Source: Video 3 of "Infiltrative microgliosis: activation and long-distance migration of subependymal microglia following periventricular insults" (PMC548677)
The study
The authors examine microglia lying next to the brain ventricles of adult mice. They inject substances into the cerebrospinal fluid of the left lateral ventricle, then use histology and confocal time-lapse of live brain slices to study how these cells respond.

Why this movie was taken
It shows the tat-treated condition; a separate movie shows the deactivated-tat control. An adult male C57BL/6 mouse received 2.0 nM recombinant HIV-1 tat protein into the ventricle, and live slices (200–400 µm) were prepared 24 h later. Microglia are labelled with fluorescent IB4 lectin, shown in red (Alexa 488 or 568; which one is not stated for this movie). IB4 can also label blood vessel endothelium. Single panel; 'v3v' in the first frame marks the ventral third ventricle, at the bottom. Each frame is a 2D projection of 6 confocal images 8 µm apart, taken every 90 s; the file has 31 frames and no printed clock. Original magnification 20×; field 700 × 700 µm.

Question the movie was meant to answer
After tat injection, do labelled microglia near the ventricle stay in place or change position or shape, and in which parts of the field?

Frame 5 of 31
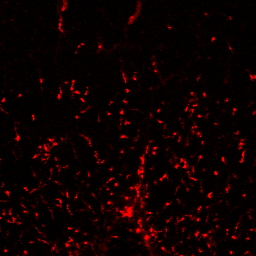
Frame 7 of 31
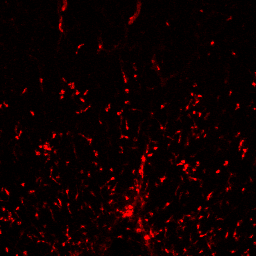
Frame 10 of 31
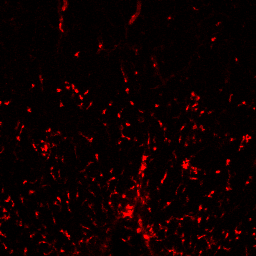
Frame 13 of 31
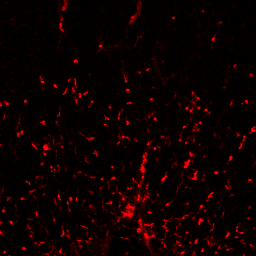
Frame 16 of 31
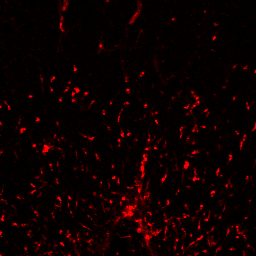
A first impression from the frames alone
The same narrow path toward the ventricle seems to be occupied again and again, suggesting a hidden track. Seen: short thin streaks lie below the knot in about frames 4-7. A faint line runs from the knot toward the ventricle in about frames 11-15, then largely breaks up. Streaks return in about frames 23-24. In frames 30-31 a long beaded line occupies nearly the same course and continues closer to the ventricle. The notes treat the late beaded line as a new alignment. Inference: different cells or processes reuse one unlabelled scaffold, such as a tanycyte or radial glial process, an axon bundle or a poorly labelled capillary. They could also follow residues left by earlier cells. A track of this kind would explain two-way traffic along a shared axis without a chemical gradient. Depth changes of one faint vessel are the main alternative.

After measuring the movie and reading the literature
Reused cell path is mostly one flexing cell
In a mouse brain slice, a line near the ventricle that looked like a hidden track used by one cell after another is better explained by a single labelled cell or process that stays put and repeatedly stretches and balls up, with other labelled objects lining up below it at the end of the movie.

Two things cannot be tested here: whether one cell or several made the signal, and whether an unlabelled scaffold lies beneath. The movie is a single-colour projection, and the case is one streak on one path.

The first reader saw streaks return to one narrow course below a knot of microglia and proposed a hidden track used by different cells. The course is real; the reuse is mostly not.

After registration (drift under 2 pixels) a streak about 25 µm long lies on the same line throughout, within 1.4 µm sideways in 29 of 31 frames. It is never vacated. When it seems to break up in frames 16-20, the streak shortens, its label gathers into a spot at the lower end, and it re-extends by frame 25. In frames 7-26 total label varies 7% while peak brightness varies 32%. Among comparison masks that also never emptied, 1 of 662 was as steady. One object stretching and balling up explains this most simply. A neighbouring cell sends a faint process toward the spot, but no label bridges the gap. Against this reading, total label rises in frames 27-31, and spots pass along the upper part at other times, so other objects do touch the line.

The long beaded line of frames 30-31 is a composite. Its lower half is nearly empty until about frame 25. Then one front climbs away from the ventricle at about 6 µm/min and a second spot climbs ahead of it, ending about 3 pixels to the side of the resident streak. This progressive filling argues against a vessel coming into focus, although one reference vessel dims late.

Tests of reuse gave little. The lower path is average among 6,000 random placements; the upper is at the 94th percentile, but ordinary among paths also chosen for being filled in frames 11-15. Field-wide, exact positions were revisited slightly more than nearby ones in all five splits, but only one interval excluded zero, uncorrected. Planting reuse in 10% of 68 patches nearly tripled the statistic, so common reuse should have shown, while rare reuse could be missed. No other movie gave clear evidence.

The source paper reports vigorous motility after tat, with no track or scaffold, and shows a process extending and retracting elsewhere. Guidance along vessels and trains along dendrites are published. What stays open is one 20-µm stretch climbed twice, 36 minutes apart; full stacks with vessel and tanycyte markers would decide it.

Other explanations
1. Unlabelled scaffold reused by different cells (10-12% for this path). For: a spot climbs the same 8-px stretch, near (176-179, 205-194) in frames 2-6 and near (174-178, 201-196) in frames 28-31, within about 2 px; field-wide, 1 of 5 time splits shows exact positions revisited more than positions 3-6 px away (0.050, CI 0.019-0.089; uncorrected). All 5 point estimates are positive (0.015-0.050). Against: 4 of 5 intervals include zero; the upper streak never empties; the lower course is no more used than random paths. Adding artificial returns to 10% of 68 early patches raised the statistic from 0.024 to 0.069, so common reuse should have shown; a few percent could be missed.

2. The spot of frames 16-20 belongs to the neighbouring cell near (166,203), which extends a faint process toward it (10%). For: process seen in frames 13-17 and again at 28. Against: signal on the straight line between them averages 15 or less with a minimum of 3 or less in every frame (noise SD 7), and the spot grows as the streak shortens.

3. One faint vessel changing focus (about 10% upper, under 5% lower). For: IB4 labels vessels, planes are 8 µm apart, and one reference vessel dims from 9,283 to 6,690 in frames 24-31. Against: references are steady in frames 16-20 while the streak condenses; the lower line fills from moving fronts.

4. Chance alignment: likely for the continuous look of frames 30-31; random placements average 0.27 coverage.

5. Drift or repeated frames: unlikely; drift is smooth and under 2 px, and no two consecutive frames are identical.

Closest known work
Nearest to the kept reading: PMC548677 (opened; the source). Figure 2c and Video 1 show a process extending and retracting in place toward debris. Same kind of behaviour; differs in dye label, 40x, and visible debris as target. What is left here is only one measured example of stretch-and-compact on a fixed line after tat.

Nearest to the rejected reading: PMC8651297 (passages opened): zebrafish microglial precursors move along hyaloid vessels used as scaffolds; differs in having the vessel labelled, in embryos.

PMC8836225 (passages opened): rod microglia in end-to-end trains along apical dendrites after oxygen-glucose deprivation; similar beaded line, but immunostained sections with a labelled substrate.

PMC3398896 (passages opened): microglia migrating to injured neurons in slices at 20-min intervals, and a statement that microglia extend and retract processes; no path reuse in the passages read.

PMC3526458 and PMC4917827 (search results only): rod microglia trains; laminin and microglial shape.

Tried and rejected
Random-path comparison: reuse not exceptional after matching selection. Visited versus never-visited pixels: excess 0.050 (CI -0.016 to 0.124), 0.085 with a 12-frame gap (CI 0.021-0.172), 0.055 (-0.021 to 0.136) and 0.026 reversed (-0.014 to 0.072); confounded by sparse or inaccessible areas, because shifts of a few pixels give nearly the same rate. On-site versus 3-6 px: 1 of 5 positive, sensitivity checked by planting. Lenient label-constancy null (0 of 434) replaced by a stricter one (1 of 662). A first run of these checks returned its picture but no printed numbers; they were rerun in a check.

